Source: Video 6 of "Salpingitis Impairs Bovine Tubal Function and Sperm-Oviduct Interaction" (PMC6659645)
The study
The authors collect oviducts from slaughtered cows in diestrus, grade them as healthy or as mildly, moderately or severely inflamed (by vessels, colour, secretions and lymphocyte counts), and compare tissue structure, ciliary beating, particle transport and the behaviour of added sperm.

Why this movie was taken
It shows bull sperm with a severely inflamed oviduct; a companion movie shows a healthy one. The inflammation is natural, not induced. A piece of ampulla was cut open, pinned in a dish, incubated with 600,000 thawed, washed bull sperm for 10 min at 37 °C, then covered with sperm buffer and kept at 37.5 °C. Bright-field, water-immersion objective, no fluorescent marker; grey levels only. One panel. The printed clock runs from 0 to 9.988 s; the methods give 100 frames per second for recording, but the file has 302 frames. Objective, scale and time since sperm were added are not stated for this movie. The paper does not identify the round object near the centre.

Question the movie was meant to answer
How do sperm lie against the lining of a severely inflamed oviduct, and do they move?

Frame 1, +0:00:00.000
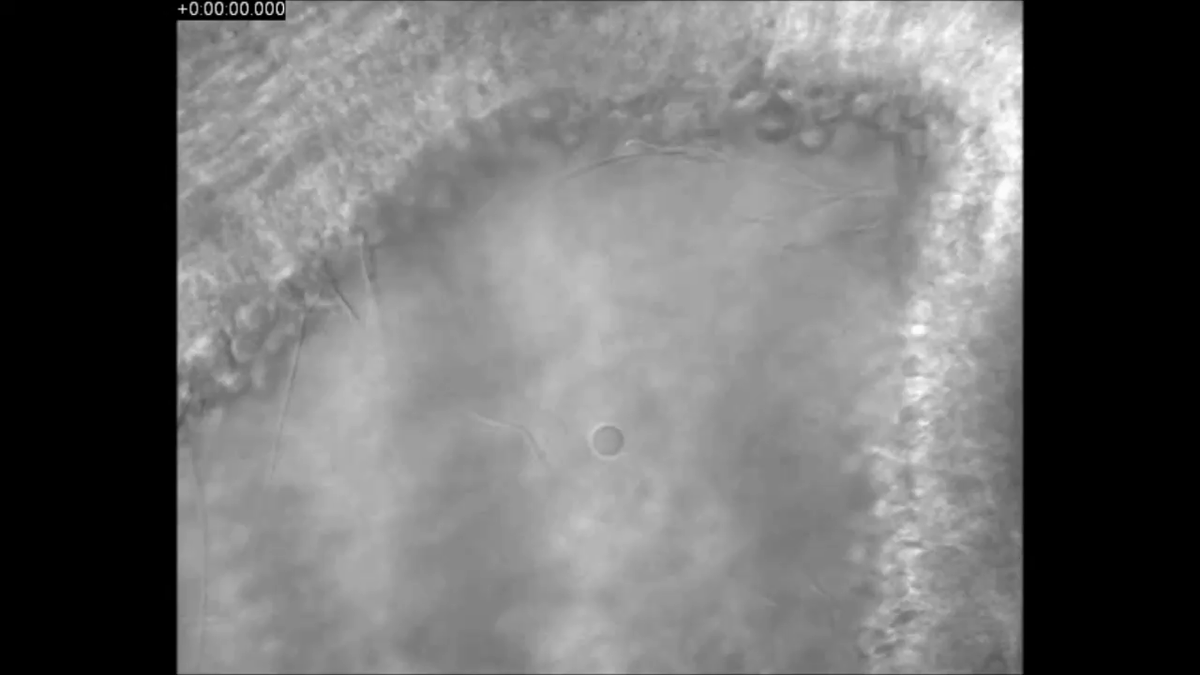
The tissue is opened ampulla, where folds of mucosa carry an epithelium of ciliated and secretory cells around a fluid-filled lumen. Ciliary beating moves fluid and eggs, while secretory cells condition the fluid. In healthy cattle, sperm are known to attach by the head to ciliated cells, through seminal plasma proteins on the sperm surface, while the tail keeps beating; sperm that stop beating lie flat on the epithelium (PMC7536416). Here added bull sperm test whether a severely inflamed lining still permits that contact, and whether the sperm move.

At the start, sperm are few and mostly close to the epithelium, but not in one uniform posture. Along one fold, several long, thin flagella extend from the epithelial edge into the lumen, as expected if the heads are held there. One of them ends against the epithelium in a stout, narrow blade that is probably its flattened head; the other heads are not clearly resolved. Along the curved end of the pocket, others lie almost parallel to the surface, some overlapping, and another lies out in the pocket with a sharp kink. Rounded cells bulge from part of the lining, which could reflect secretory swelling or shedding of damaged cells. The round body in the lumen may be a detached cell or a droplet. Individual cilia are not resolved, and one frame cannot show whether cilia or tails are beating.

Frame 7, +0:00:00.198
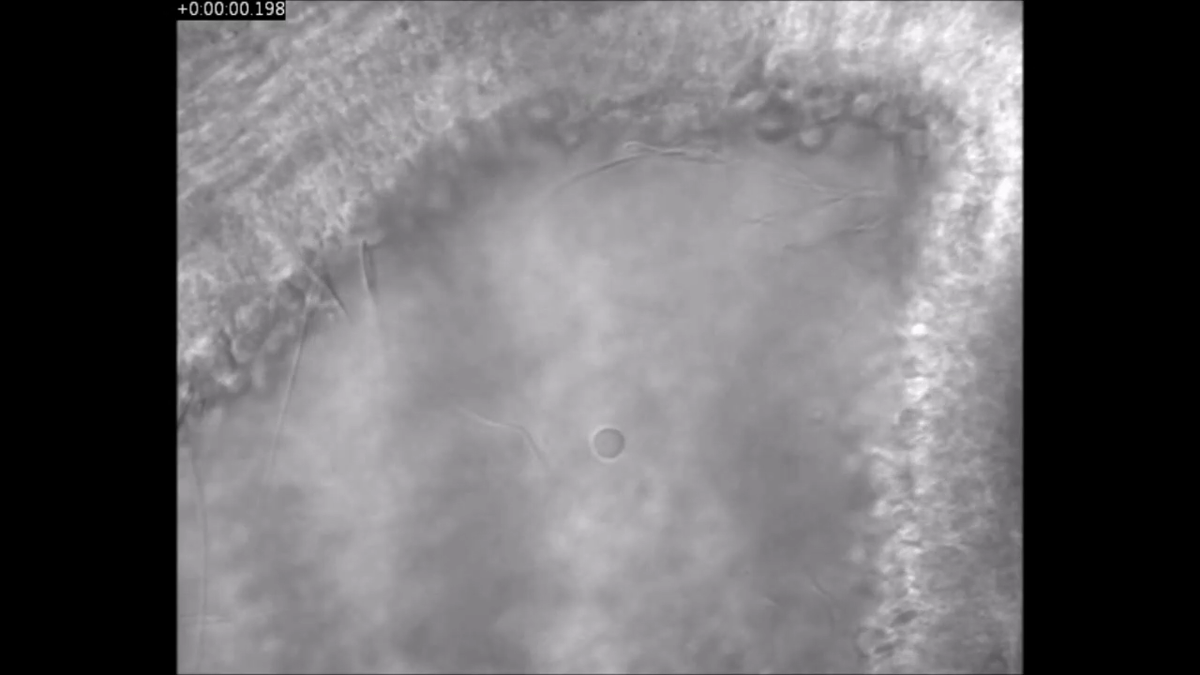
The sperm at the first fold are already being rocked within this 0.2 s, but none visibly beats. The long flagellum sways about 1.5 µm sideways and back as one nearly straight rod, taking a bull sperm head as about 9 µm for scale. A short, dark flagellar segment beside it swings its free end about 3 µm toward the long flagellum and partly back, keeping its shape. An active, dynein-driven beat would send a bend along the tail; none is visible, so pushing by cilia, fluid or slight tissue movement is the likelier cause. The kinked sperm keeps its bend without advancing, and the overlapping sperm along the curved lining hold their arrangement.

The lining's fine texture cannot yet be judged, because these first frames are heavily compressed. Lack of beating alone does not show binding: a dead sperm lodged against the surface would look similar. Nor can this interval tell whether inflammation or thawing silenced the tails.

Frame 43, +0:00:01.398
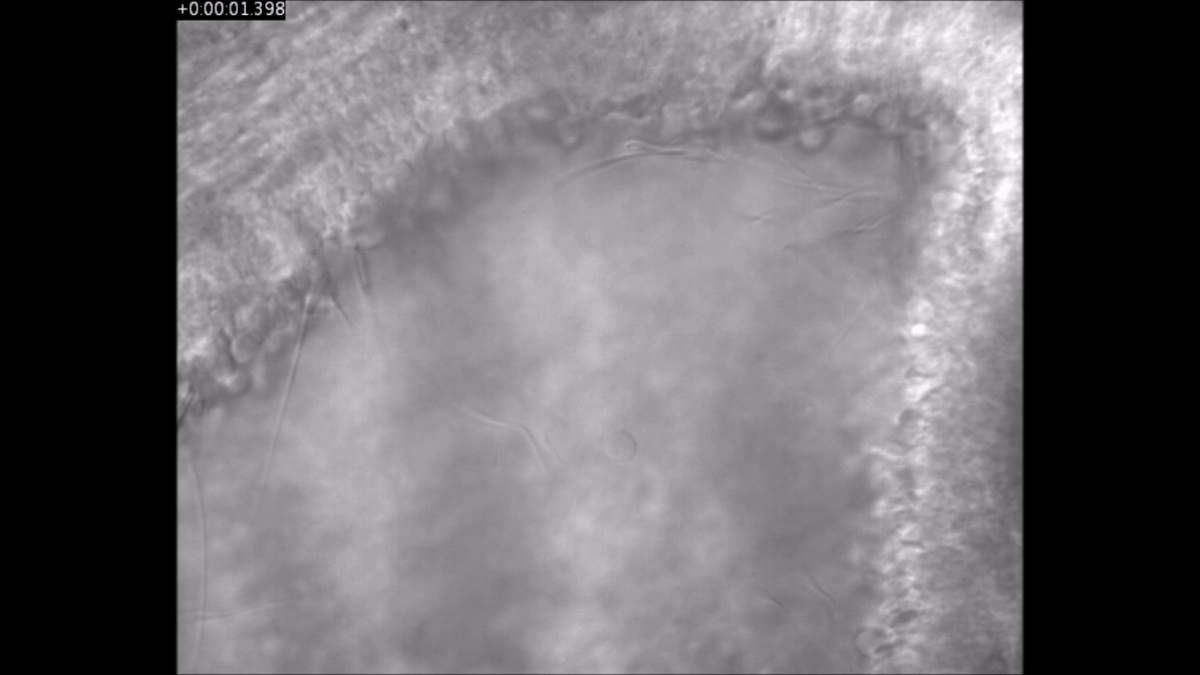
The long sperm at the first fold is rocked rhythmically while its tail stays stiff. Its free end swings about 3 µm toward the fold and returns, with faster rocking of about five cycles a second on top. In step with this, its front end alternates between a thin bright rod and a broad dark blade, which is how a flattened bull sperm head looks when it turns between edge-on and face-on. The tail stays nearly straight, so cilia or surface mucus are probably turning the cell from its head end, although a feeble beat of its own is not excluded. A neighbouring flagellum that crosses it tilts back and forth as a whole piece. The overlapping sperm along the curved lining and the kinked sperm keep their arrangement.

The round body drifts about 2 µm toward the opposite fold and away from the curved end, so it is loose in slowly moving fluid. Its dark centre also fades almost to nothing while the kinked sperm stays equally sharp. The body itself is therefore moving in depth through the focal plane, so this is not evidence of lysis. The kinked sperm does not follow it, and is probably stuck to mucus or to a surface beneath.

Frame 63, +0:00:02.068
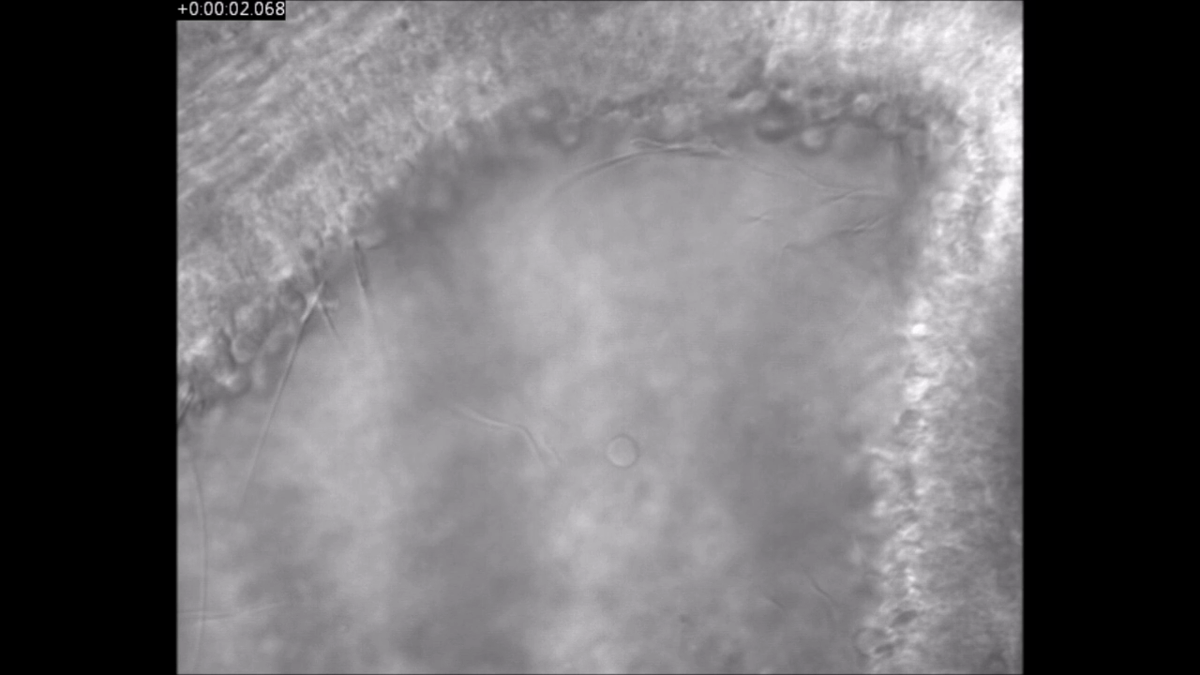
The long flagellum beside the fold tilts as one stiff rod: its free end swings about 5 degrees toward the fold, mostly early in the interval, and its head end also slides about 1 µm the same way. The five-per-second rocking continues on top of this. No bend travels along the tail, as an active dynein-driven beat would require, so fluid, cilia or slight tissue movement is probably pushing a quiescent or dead cell. Because both ends move, the contact looks loose rather than fixed. The stout neighbour ends at the epithelium in an outlined blade with a fainter tail beyond it, which fits a flattened head seen partly face-on against a rounded cell: head-first contact, but not proof of specific binding.

The kinked sperm and those along the curved lining keep their shapes and places. The round body scarcely drifts sideways, so bulk flow there remains weak. It sharpens again with a bright centre where it had been dark, as a smooth refractile sphere does after crossing the focal plane, which again argues against lysis.

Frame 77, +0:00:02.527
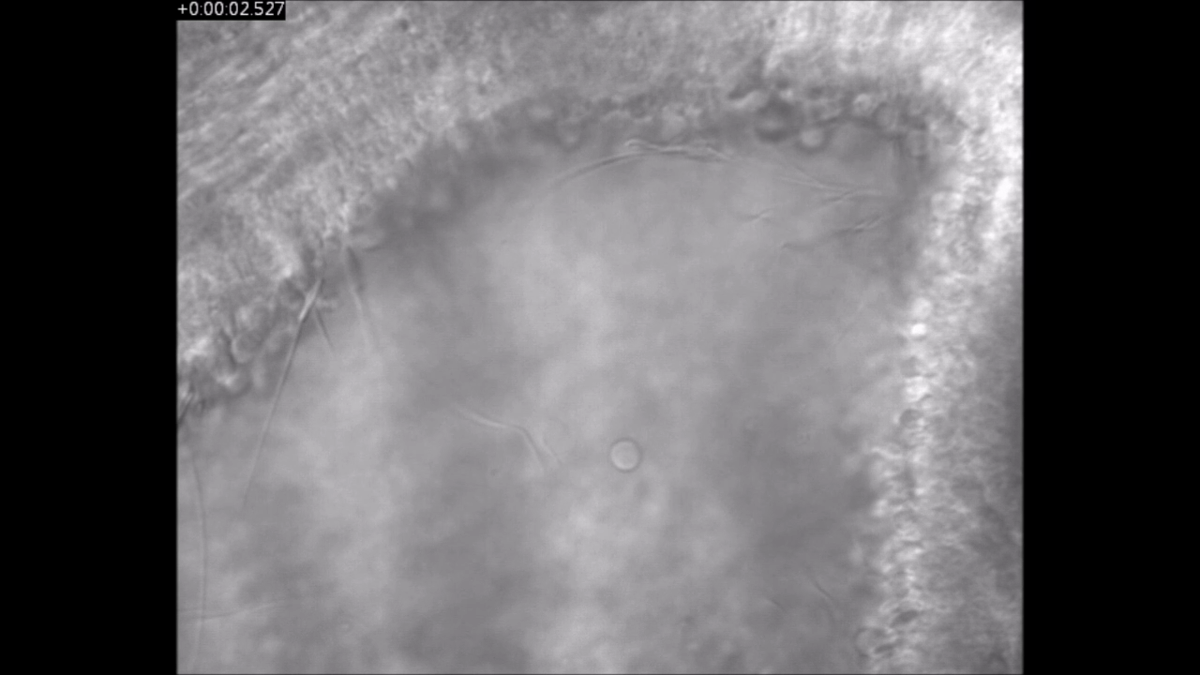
The sperm along the fold are still being moved rather than swimming, and the pushes look local. The long sperm keeps rocking about five times a second: its head turns broad and dark twice in this interval, about 0.2 s apart, while its tail stays straight. The stout neighbour holds nearly the same posture for most of the time, then in the last tenth of a second or so its head slips along the epithelium toward the long flagellum and looks darker and less sharp. No travelling bend forms in any of them.

The rounded cell beside them barely moves, and neither the kinked sperm nor those along the curved lining show a matching jump, so whole-tissue movement or a lumen-wide current is unlikely. Cilia beating beneath these sperm, or a small eddy they create, would probably explain it. The slip also suggests that the stout sperm's contact is loose or carried on something movable, such as cilia or mucus. The round body creeps only slightly, so flow in mid-lumen remains weak.

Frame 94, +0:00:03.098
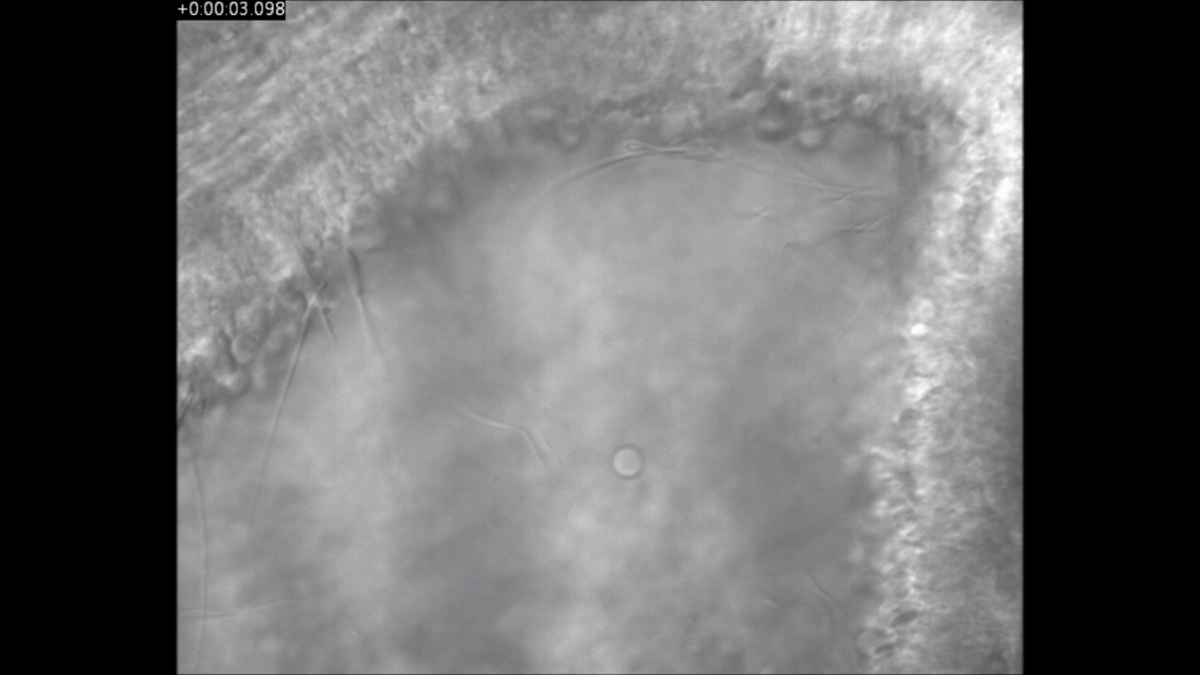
The epithelium of the fold opposite the stiff flagella shows that its cilia are alive. Patches about a cell wide shift their fine edge back and forth in a regular rhythm, one about 4.7 times a second and another about 6, while the larger rounded structures stay in place. Neighbouring patches keep different rates, as separate ciliated cells would, and unlike drift of the whole fold. No single cilium is resolved. In other work, cilia of untreated bovine ampulla beat about 17 to 20 times a second (PMC4832340), so these seem slow, though 30 pictures a second limits the comparison.

The sperm at the first fold rock at nearly the same rate, about 5 per second, and still show no travelling bend, so beating cilia beneath them are now the likeliest driver. The long flagellum ends displaced about 1 µm lumenward, still nearly straight, and the pieces that cross it partly realign.

The kinked sperm and those along the curved lining keep their places, and the round body creeps only slightly away from the curved end. The beating therefore drives little visible transport in mid-lumen.

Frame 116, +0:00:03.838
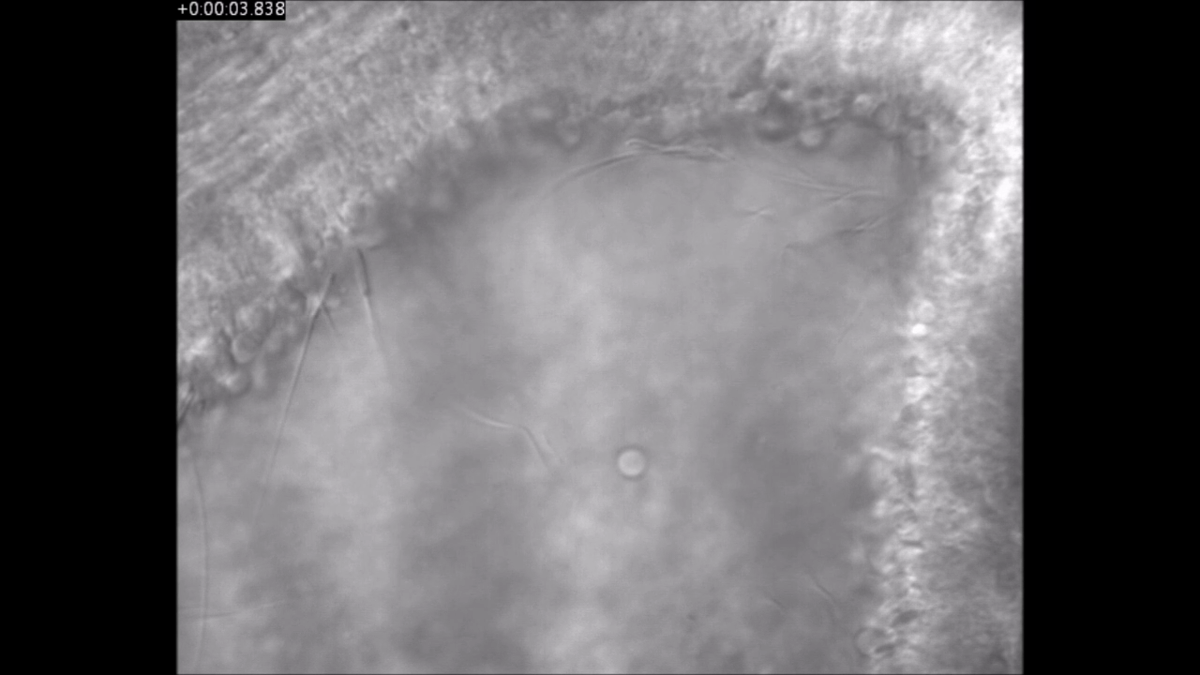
The sperm at the first fold are still being carried rather than swimming. The long flagellum and its stout neighbour both end up displaced about 1 µm in the same direction along the fold, toward the curved end, while the rounded epithelial cells beside them stay put. Neither forms a travelling bend. A shared shift fits passive carriage by beating cilia, local flow or a common mucus strand, though none of these is resolved.

All the while the long sperm's head keeps turning, showing its broad dark face about every 0.2 s and a thin edge in between. Head and tail lie on one line, with the head at the epithelium and the tail trailing into the lumen, so this sperm too is placed head-first. Since its head both turns and slides along the surface, its contact is loose or is with something movable, such as the cilia themselves.

The opposite fold's edge keeps its patchwise beat while its larger structures stay in place. The round body creeps toward that fold by only about 1 µm, and the kinked sperm and those along the curved lining hold their places, so mid-lumen transport remains weak.

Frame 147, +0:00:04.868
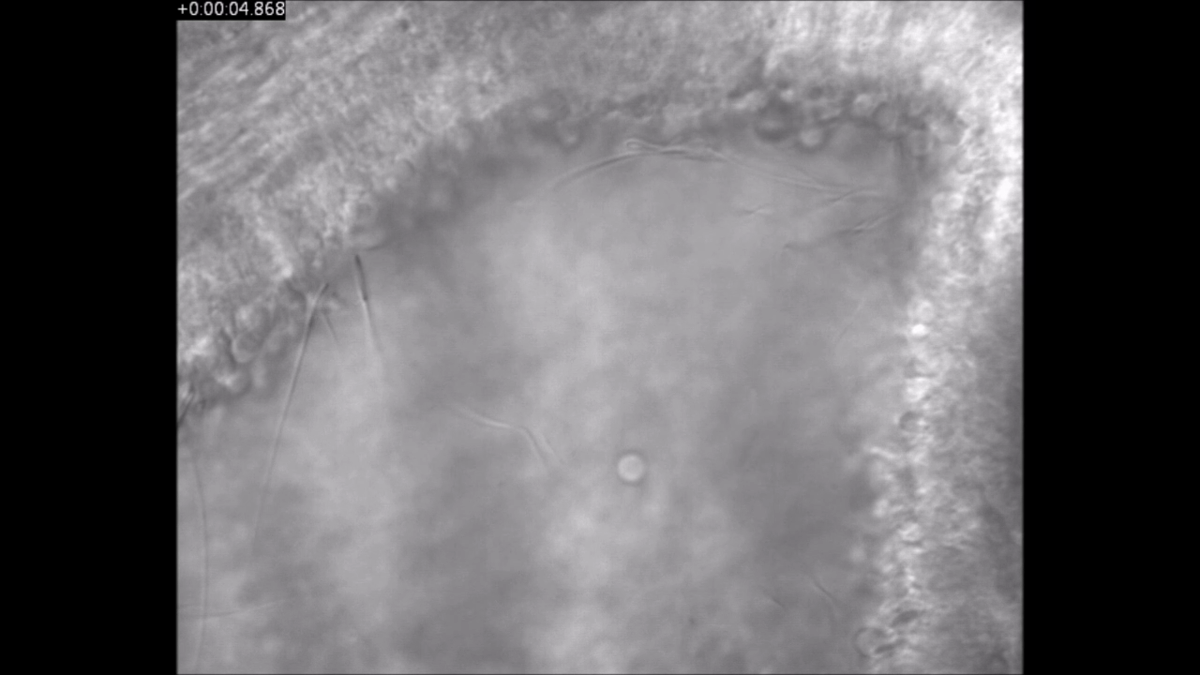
The sperm at the first fold are rocked back and forth rather than carried steadily along it. The long flagellum's free end swings about 3 µm toward the fold at about 4.1 s, lingers there for a quarter of a second, then swings back, so that it ends almost where it began. Meanwhile its stout neighbour slides about 1.5 µm lumenward with almost no change of angle. Their differing paths weaken my suggestion that one mucus strand or current carries both; separate pushes from nearby cilia or small eddies are more likely, though tissue movement remains possible.

The long sperm's head turns broad and dark five times in this second, at nearly even spacing, so the same rhythmic driver is still acting on it. No bend travels down either tail, and the epithelial cells beside them keep their places.

The kinked sperm stays put, and the round body creeps only slightly away from the curved end. The flagella along the curved lining keep their arrangement, trembling by only a fraction of a micrometre at a similar rate. One second of rocking has thus produced little net transport and no sign of swimming.

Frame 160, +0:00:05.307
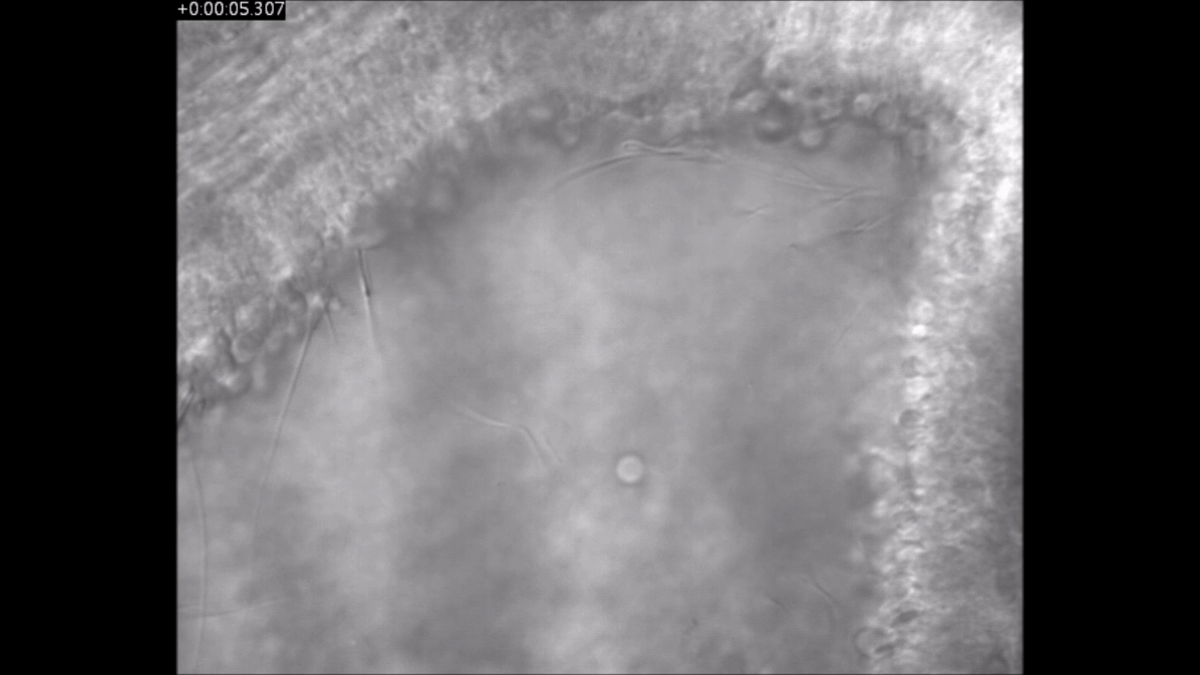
The sperm at the first fold are still being jostled against the epithelium in the same steady rhythm. The long sperm's head turns face-on twice within 0.4 s, about 0.2 s apart, then is hard to see at the end, while its tail stays nearly straight and the rounded cells beside it keep their places. Such even timing fits cilia beating at about five cycles a second beneath it better than chance currents.

Its stout neighbour holds its pose until the last tenth of a second, then slips slightly toward the epithelium and appears thinner and paler, with a dark spot where the tail begins. A flattened bull sperm head rolling about its long axis could produce this, though a tilt through focus would look similar. Reaching the rounded cell's edge does not show binding.

No tail carries a travelling bend, and the kinked sperm and the round body scarcely move, so the larger movements remain local to the fold.

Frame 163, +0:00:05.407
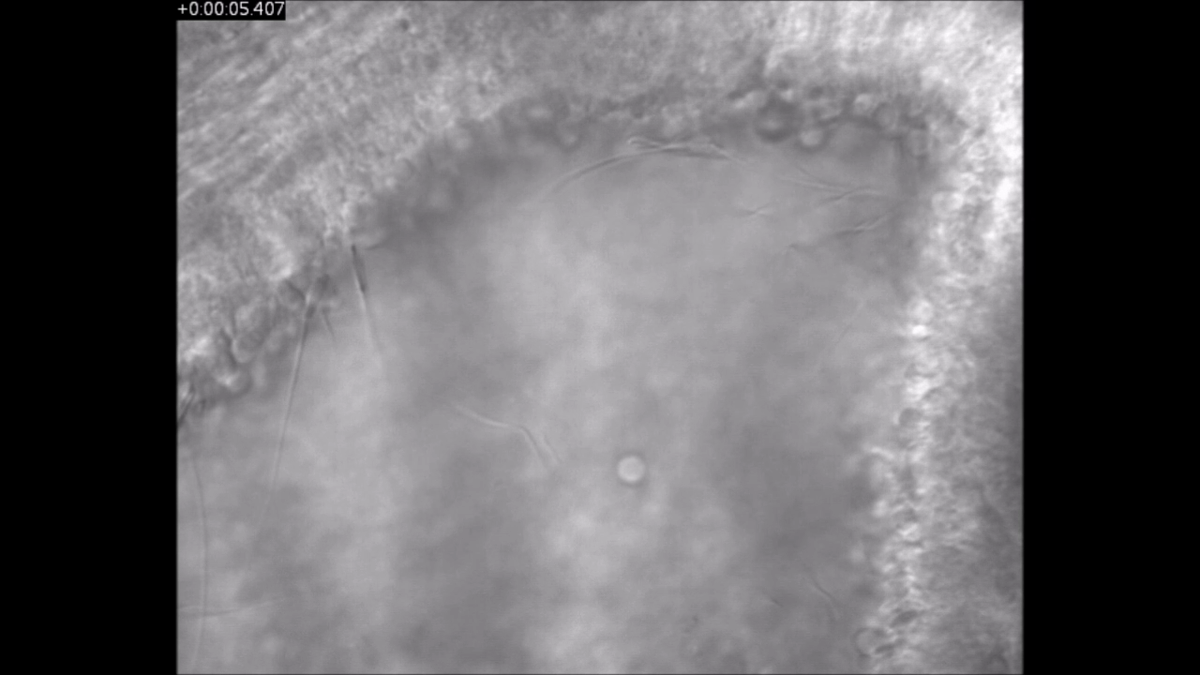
The epithelial surface is probably still pushing on the sperm at the first fold, because the stout sperm now moves mainly at its epithelial end. Over 0.1 s that end slides toward the long flagellum while the far part of its tail barely shifts, so the cell pivots about its tail with no visible travelling bend. A lumen current would more likely swing the free tail, so live cilia or mucus moving at the surface fit better, although neither is resolved. The head-like segment is broad and dark again, so its earlier thinning was probably a reversible roll or tilt.

The long flagellum behaves differently: its free end swings away from the fold, mostly in the last 0.04 s, and it stays nearly straight. The two sperm are therefore probably pushed separately.

The opposite fold's fine edge changes only subtly, and the kinked sperm and round body scarcely move, so there is still no sign of swimming or appreciable mid-lumen transport.

